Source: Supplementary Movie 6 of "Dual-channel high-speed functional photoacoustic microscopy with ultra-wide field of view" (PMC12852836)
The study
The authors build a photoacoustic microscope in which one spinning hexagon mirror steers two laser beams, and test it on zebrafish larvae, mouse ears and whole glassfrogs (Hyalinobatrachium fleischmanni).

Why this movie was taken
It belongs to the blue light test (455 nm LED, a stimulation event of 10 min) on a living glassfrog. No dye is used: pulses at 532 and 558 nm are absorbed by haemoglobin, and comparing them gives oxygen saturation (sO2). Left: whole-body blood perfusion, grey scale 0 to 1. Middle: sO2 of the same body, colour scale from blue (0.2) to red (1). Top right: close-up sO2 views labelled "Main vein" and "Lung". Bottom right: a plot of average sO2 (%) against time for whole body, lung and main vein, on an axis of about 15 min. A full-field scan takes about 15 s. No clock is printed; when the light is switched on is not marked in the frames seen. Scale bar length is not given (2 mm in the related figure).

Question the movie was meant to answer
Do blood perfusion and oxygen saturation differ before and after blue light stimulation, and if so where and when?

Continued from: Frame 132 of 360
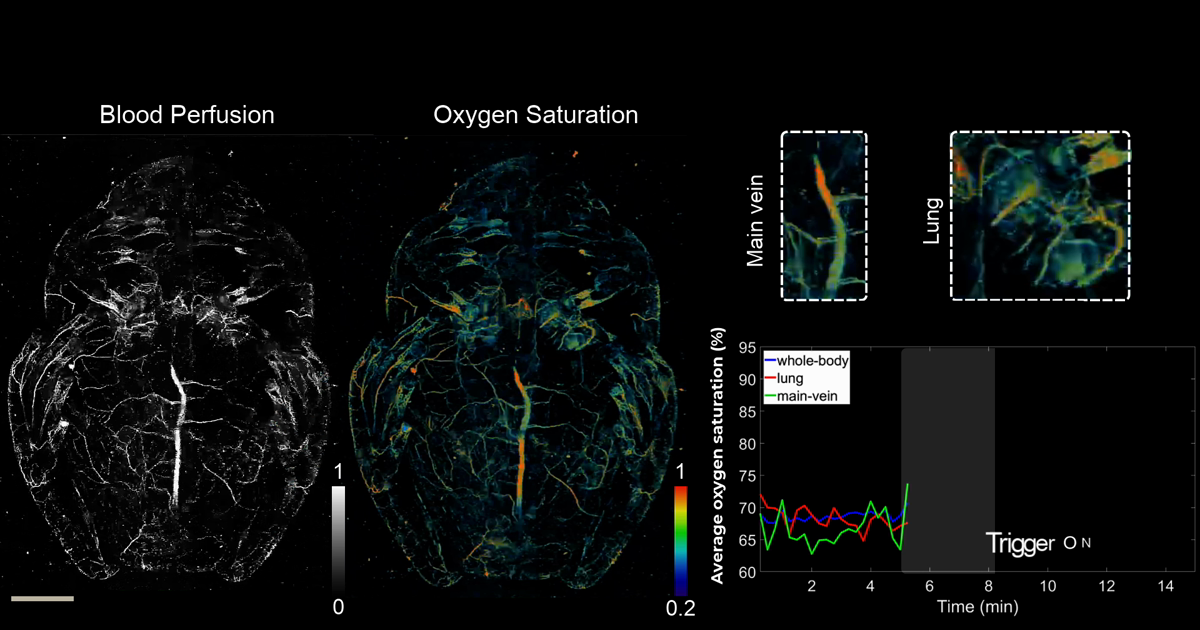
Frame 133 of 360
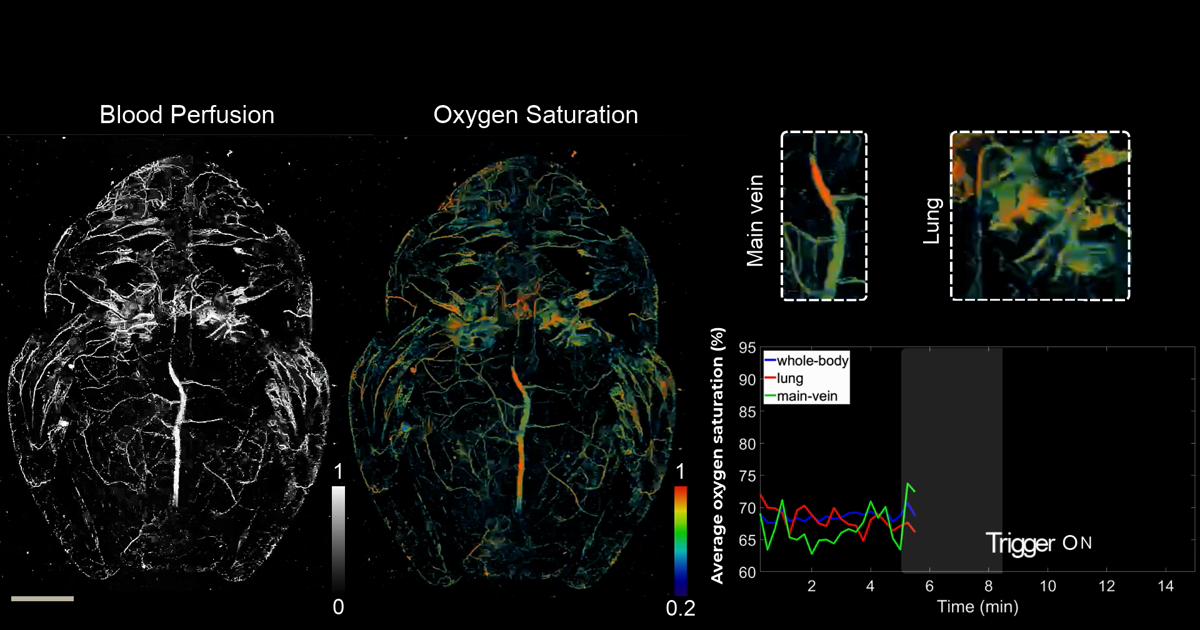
The frog's red cells now fill the head and chest much more completely. A branching network appears across the snout, covering about seven times the area of one scan earlier, vessels beside the lung thicken and merge, and forelimb vessels become more continuous. The belly network has barely filled further. This fits arterioles opening first toward the head and limbs rather than uniform relaxation. The midline vein and its side branches keep their positions, arguing against a large body shift, but a raised throat floor or inflated lung could still bring vessels into focus.

The newly drawn points, main vein about 72%, whole body 69% and lung 66%, belong to the previous scan. The vein therefore stayed above baseline for a second scan, while the whole body fell back to its old ceiling before most vessels had filled.

In the new scan, the vein's headward end and tailward half stay rich with a poorer middle between, and lung vessels turn richer in broad patches. The patches suggest that oxygen rises along with the filling.

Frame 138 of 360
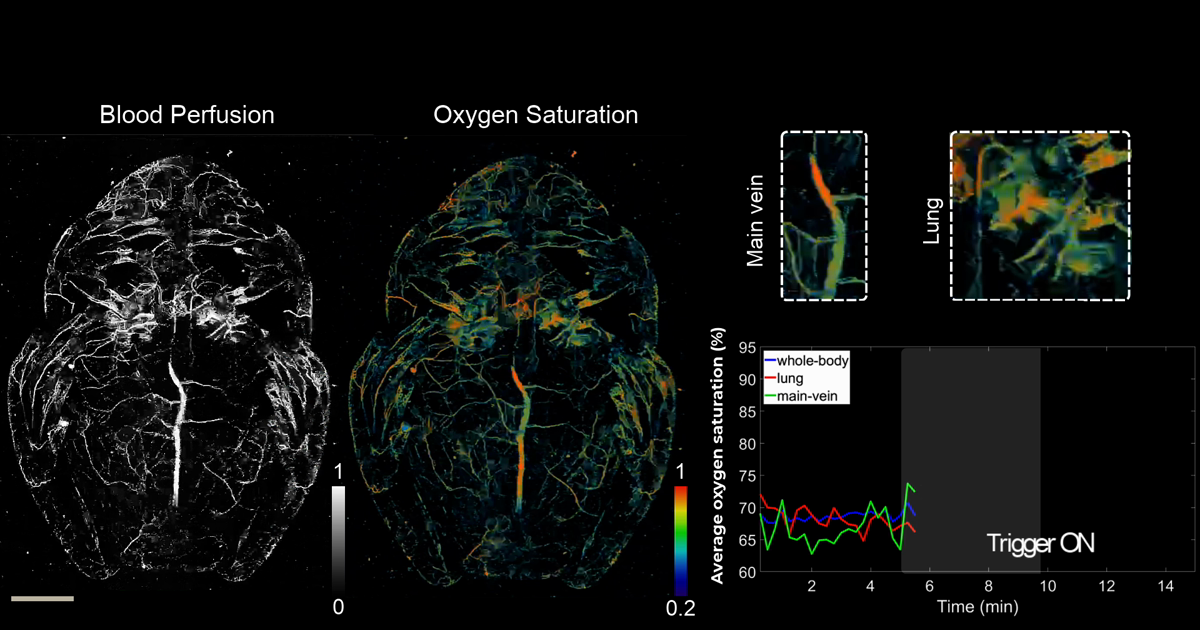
The frog's circulation shows nothing new here: its vessels and saturation pattern are held from the third scan in the light, at about 5.75 min, and all three curves still end at 5.5 min. The light band now reaches almost 10 min on the axis, but that is the animation drawing itself, so the response has been followed for well under a minute of light, not several minutes.

The plotted evidence is two light scans: a main vein above its baseline range in both, a whole-body average above its range only in the first, and a lung average that never rose. That pattern points to a change in tissue flow or venous drainage more than to better oxygen loading in the lung. The held image, with its filled head and richer lung patches, is not in the averages yet. Whether the change is sustained vessel relaxation or a brief startle depends on whether the vein stays above about 71% and the head and limb vessels stay filled.

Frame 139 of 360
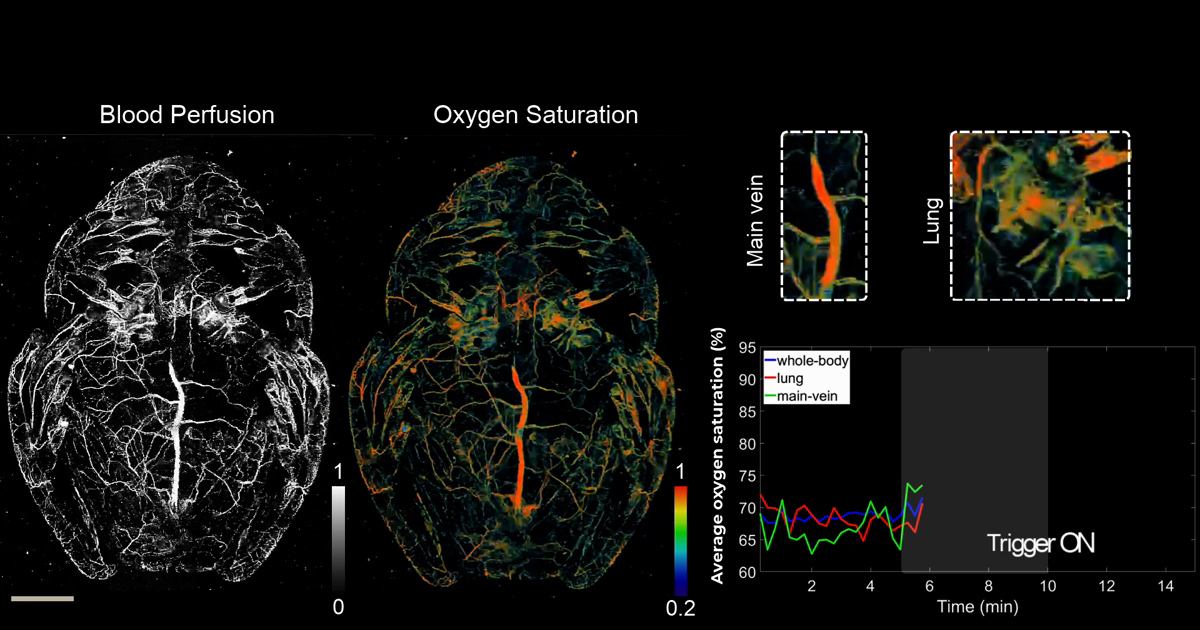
The frog's red cells fill the whole trunk at about 6 min, and its vessels turn richer almost everywhere at once. In one scan the belly mesh covers more than twice its former area, broken side branches become continuous toward the flanks and thighs, and limb vessels thicken. Because these vessels keep their courses around an unmoved midline vein, wider arteriolar opening, perhaps with red cells released from the liver, fits better than a posture shift. Filling has thus moved from head and chest to belly and limbs over about 15 s, so flow is not directed only to the head.

The vein is now very rich along almost its full length, including a newly visible tailward fork, probably where pelvic veins join. Faster flow with less extraction per red cell could explain this. Its average for this scan is not drawn yet.

The newly drawn points describe the previous scan, when the head and chest filled: main vein about 73-74%, above baseline for a third scan, whole body 71-72%, and lung 70-71%, still within its baseline range. Better oxygen loading may contribute but is not established.

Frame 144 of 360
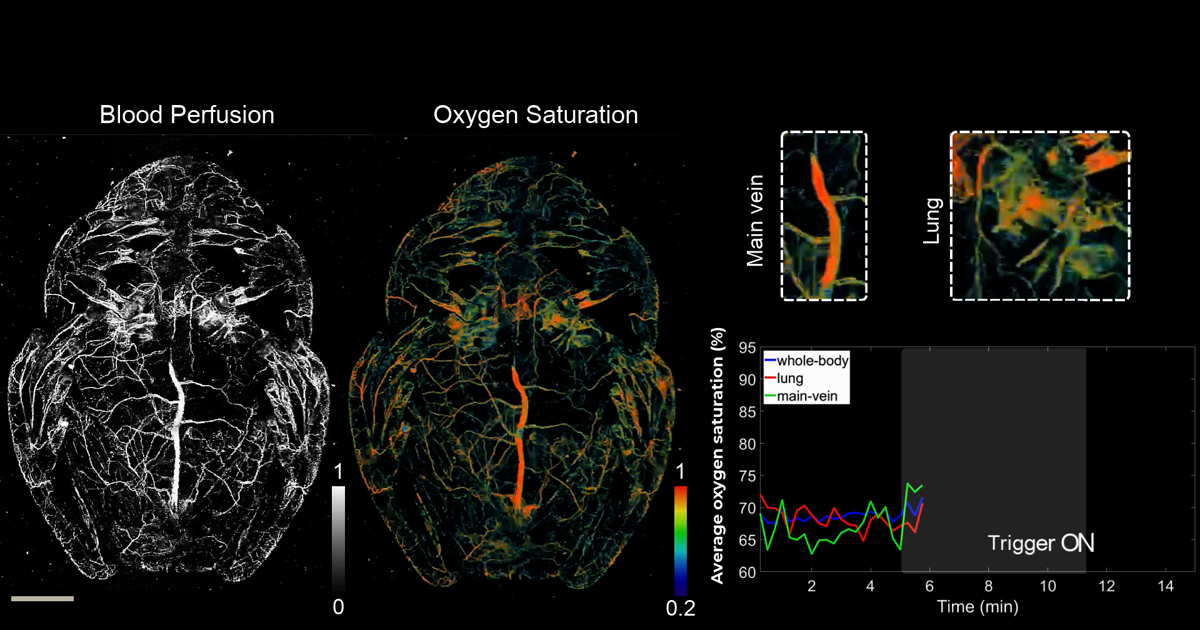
The frog's circulation shows nothing new here: its vessels and saturation pattern are held from the scan at about 6 min, and all three curves still end at 5.75 min. The light band now reaches past 11 min on the axis, but only as animation, so the response has been followed for about one minute of light.

Across the three plotted light scans, the main vein has stayed above its unstimulated range, while the whole-body average has exceeded its own in two. The held image, rich throughout the vein and filled across the trunk, will be the fourth. A brief startle now looks less likely than a maintained change in tissue flow or skin drainage, though longer arousal could produce the same pattern. The lung's late rise is a single point inside its baseline range. If lung saturation climbs beyond about 72% and stays there, better oxygen loading, perhaps from stronger breathing, would become a credible second contributor; if it falls while the vein stays rich, changes in the tissues or skin would remain the better explanation.

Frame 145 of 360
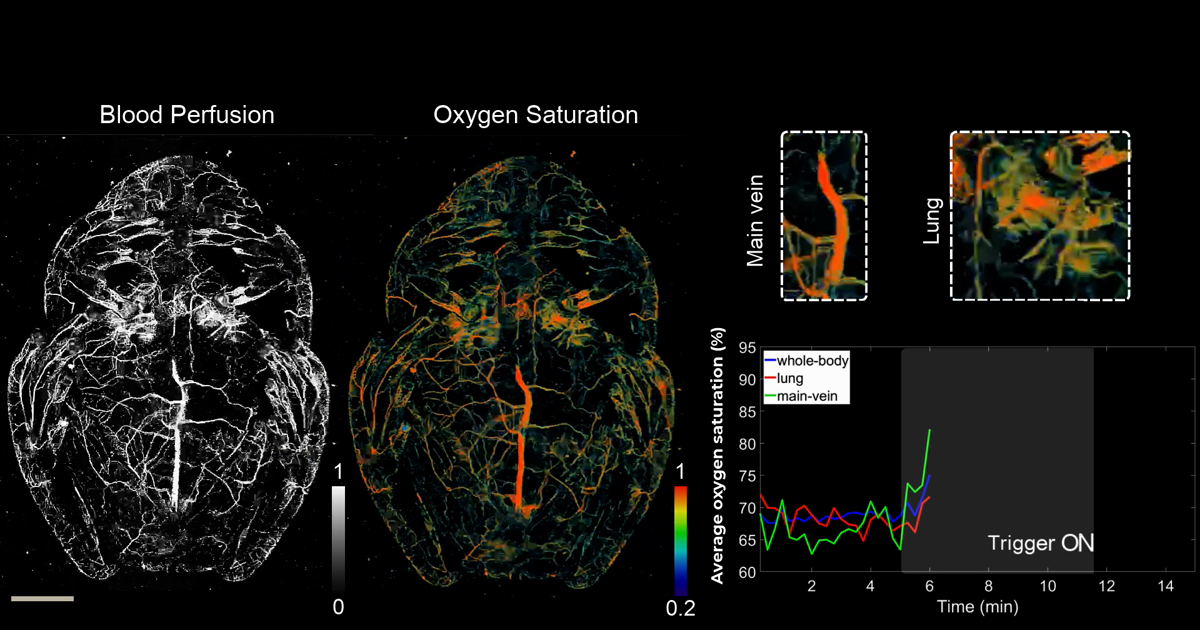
The frog's venous blood became much richer in oxygen in the same scan that filled its trunk, about one minute into the light. The newly drawn points at 6 min belong to that previous scan: the main vein leaps from about 73% to 82%, some 11 points above its highest unstimulated value, and whole-body saturation reaches about 75%, its clearest departure yet from its narrow baseline. Filling and oxygen thus rose together, as expected if arterioles open and faster flow leaves less time for extraction. A brief startle is now an unlikely explanation.

The lung average rises only to about 71-72%, still within its baseline range, so better lung loading is not established as the driver.

In the new scan, overall filling gains little more, the vein stays rich along its length, and small vessels joining its middle stretch turn richer and fuller. The blood therefore seems to arrive already oxygen-rich. Skin uptake could add oxygen; both processes may act together. These branches also weaken my earlier idea of poorer tributary blood diluting the vein. The lung average mixes vessel types and cannot exclude some pulmonary contribution.

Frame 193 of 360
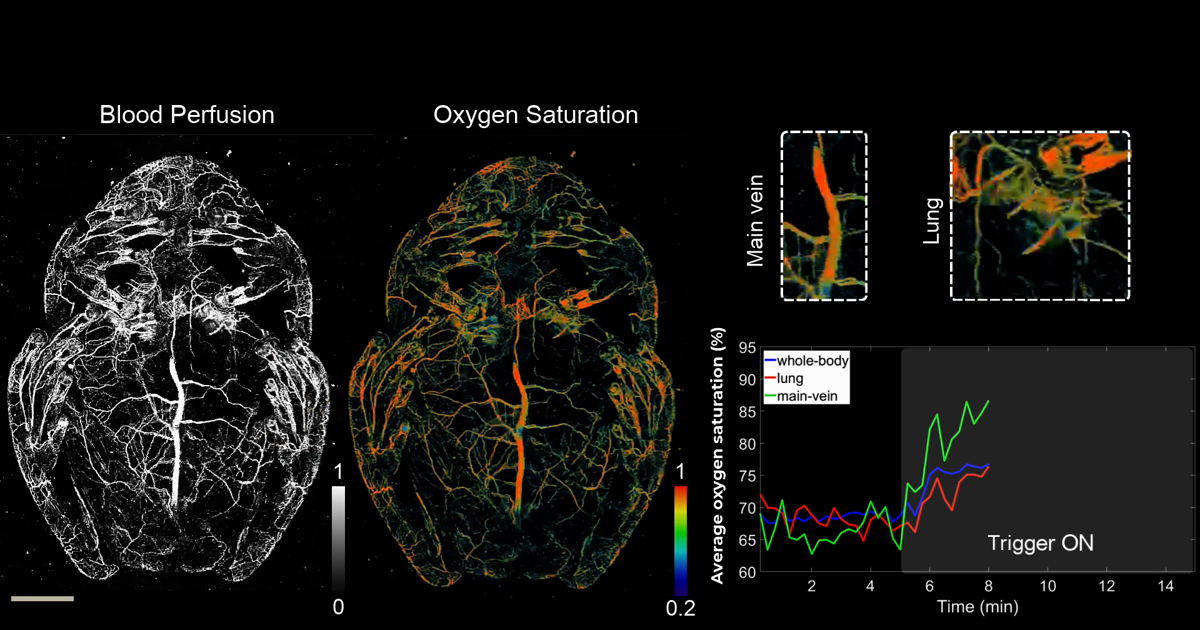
The frog's circulation settles into a sustained, richer oxygen state during two further minutes of light. Whole-body saturation plateaus near 75-77% from about 6.25 min, while the main vein swings between about 77% and 87%, so every plotted scan stays above its baseline range.

The lung average reaches 74-75% at 6.25 min, dips to about 69-70% at 6.75 min, then holds near 74-76% from 7 min, meeting the test I set for a lung contribution. Stronger breathing is one candidate. Richer venous blood returning through the single ventricle to the lungs would also raise it. The rich central lung patch had largely gone in the scan that gave the 76% point, so that patch alone cannot explain the rise.

Red cells now fill snout and limb vessels more densely, and many limb vessels look richer, fitting widespread arteriolar relaxation. Reduced extraction cannot lift venous blood above its arterial supply, so the vein's lead over the lung region suggests skin uptake, or a lung average that includes poorer vessels.

In the newest scan, not yet plotted, the vein's middle stretch and the side branches turn somewhat poorer while its ends stay rich, so another downward swing may be starting.

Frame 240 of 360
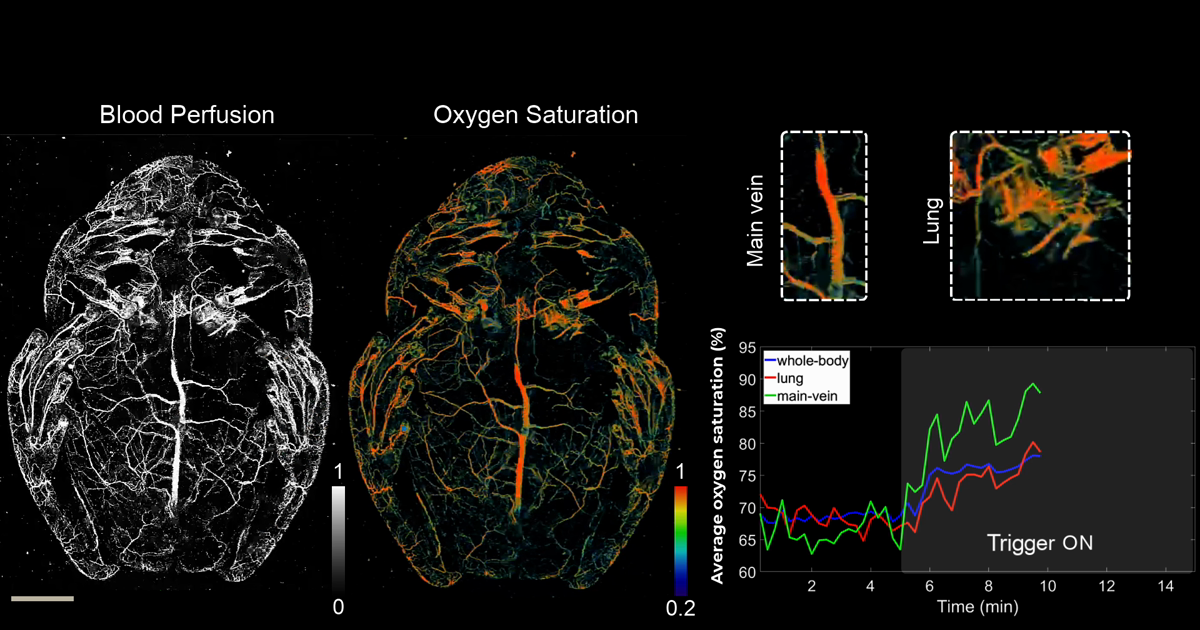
The frog's oxygen state dips and then climbs to its highest level so far, nearly five minutes into the light. The main vein falls from about 87% to 80% in one scan, lingers near 80-81%, reaches about 89% at 9.5 min and eases to 88%. The lung follows the same course, from about 76% to 73%, then 80% and 79%, and the whole body dips slightly before reaching about 78%.

This shared timing suggests a common influence, such as episodic breathing or swings in cardiac output, on top of reduced tissue extraction. Scans this far apart cannot show which region leads. Lung vessels become richer in their central cluster, and their average now slightly exceeds the whole body's, strengthening the case for a pulmonary contribution.

Red-cell filling does not keep pace: the snout network looks sparser while major limb and trunk vessels stay filled. The late gain therefore reflects more oxygen per red cell rather than further vessel recruitment. The vein still exceeds the lung average, so skin uptake remains plausible.

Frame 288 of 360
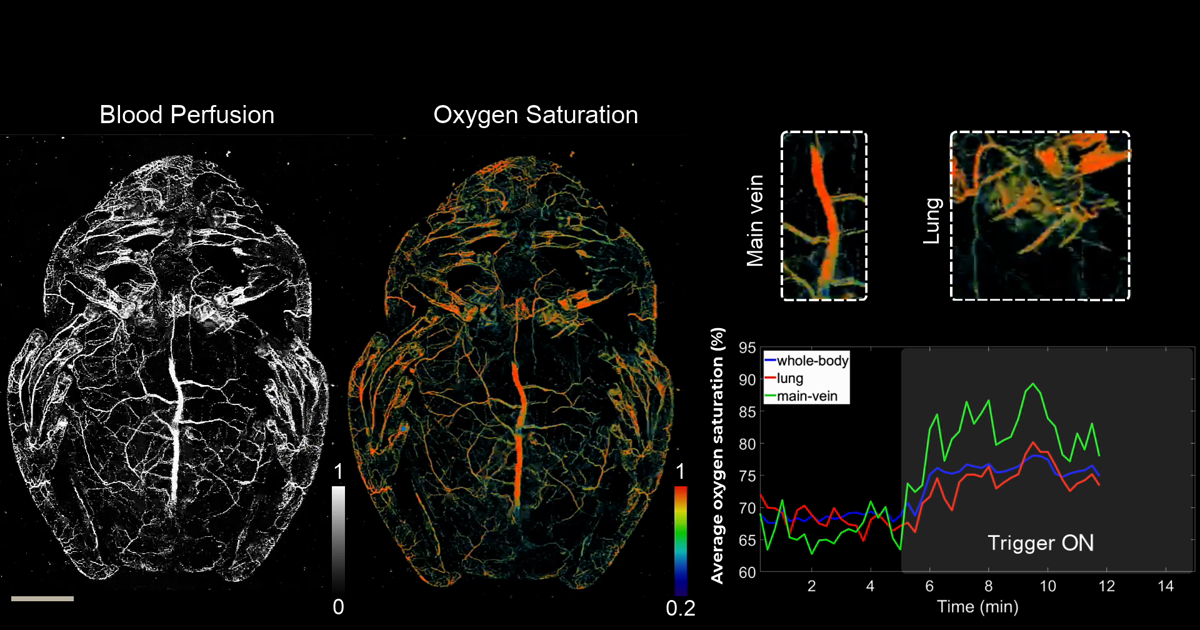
The frog gives back part of its oxygen gain while the light stays on, but does not return to baseline. From the 9.5 min peak to about 10.75 min, the main vein falls over several scans from 89% to 77%, and the lung from 80% to 72-73%. Whole-body saturation drops from 78% to about 75%. All then recover partly, with the vein swinging between about 78% and 83%.

The major limb and trunk vessels stay filled, so this is not a collapse of perfusion. Tissues may be extracting more oxygen as flow slackens, and the lung's fall suggests arterial supply slips too. In mouse smooth muscle, blue-light relaxation grows when a desensitising kinase is blocked (PMC8716924), so adaptation is possible; a slow breathing or cardiac swing would look similar. Simple progressive heating fits poorly.

At the low point, the vein's middle stretch and the side branches joining it become poorer, while both its headward end and its tailward half stay rich. Poorer tributary blood entering there could lower the middle, but rich blood again further headward needs unmixed streams, or vein depth biasing the reading. In the latest scan, not yet plotted, the vein looks rich almost throughout, so another upward swing is likely.

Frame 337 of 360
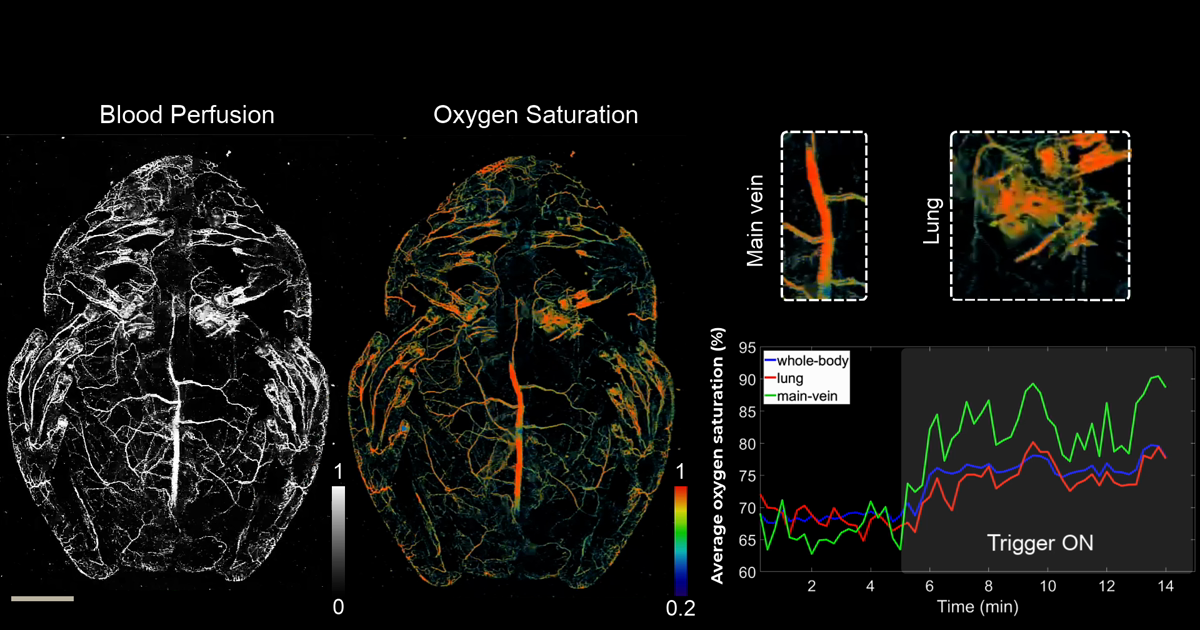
The frog regains its full oxygen response while the light is still on. The main vein hovers near 78-80%, apart from a one-scan spike to 86% at 12 min, then climbs from about 12.75 min to 90-91% near 13.75 min and eases to 89%. Whole-body saturation reaches about 79-80%, slightly above its 9.5 min peak. This weakens my suggestion of adaptation and favours slow swings in flow or breathing on top of a maintained response.

The vein jumps to about 86% at 13 min while the lung stays near 73-74%; the lung rises to 78% one scan later. That order fits reduced extraction or skin uptake enriching venous return first, although a single 15-s lag is thin evidence.

The vein's middle stretch, next to the joining side branches, turns poorer at about 12.75 min while its two ends stay rich, then becomes rich one scan later. The 86% spike and the later climb both come from scans in which that stretch is rich, so much of the vein's swing arises there. The snout network thins in the latest scan while belly and major vessels stay filled, so the gain is again more oxygen per red cell. The lung's central cluster becomes very rich, possibly through changed inflation.

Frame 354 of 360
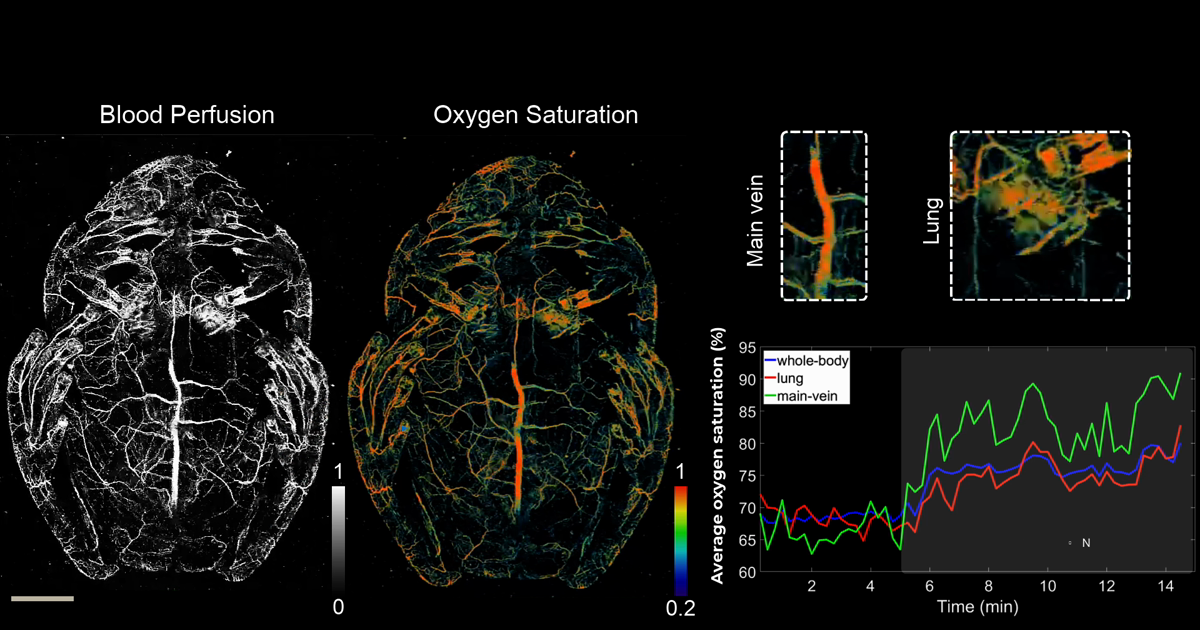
The frog's venous and lung blood reach their highest plotted oxygen levels at 14.5 min, about 9.5 min into the light. The main vein slips to about 87% and rebounds to 91%. The whole body dips to about 77% and returns to 80%, while the lung holds near 78%, then jumps to 83%, clearly above the whole-body average. Vein and lung rise in the same scan, so the earlier vein-first order does not recur. A shared swing in flow or breathing on top of a maintained response fits better, with probably a larger lung contribution.

Those record values belong to the previous scan, when the lung's central cluster was smaller but partly very rich. In the newest scan, not yet plotted, the cluster spreads more broadly but looks less rich, and the vein's headward part and side branches look slightly poorer. The peak is therefore probably brief. Snout and chest vessels refill modestly, so this easing is not a loss of filling.

The fading label is animation, as the light band continues, so recovery after light remains untested.

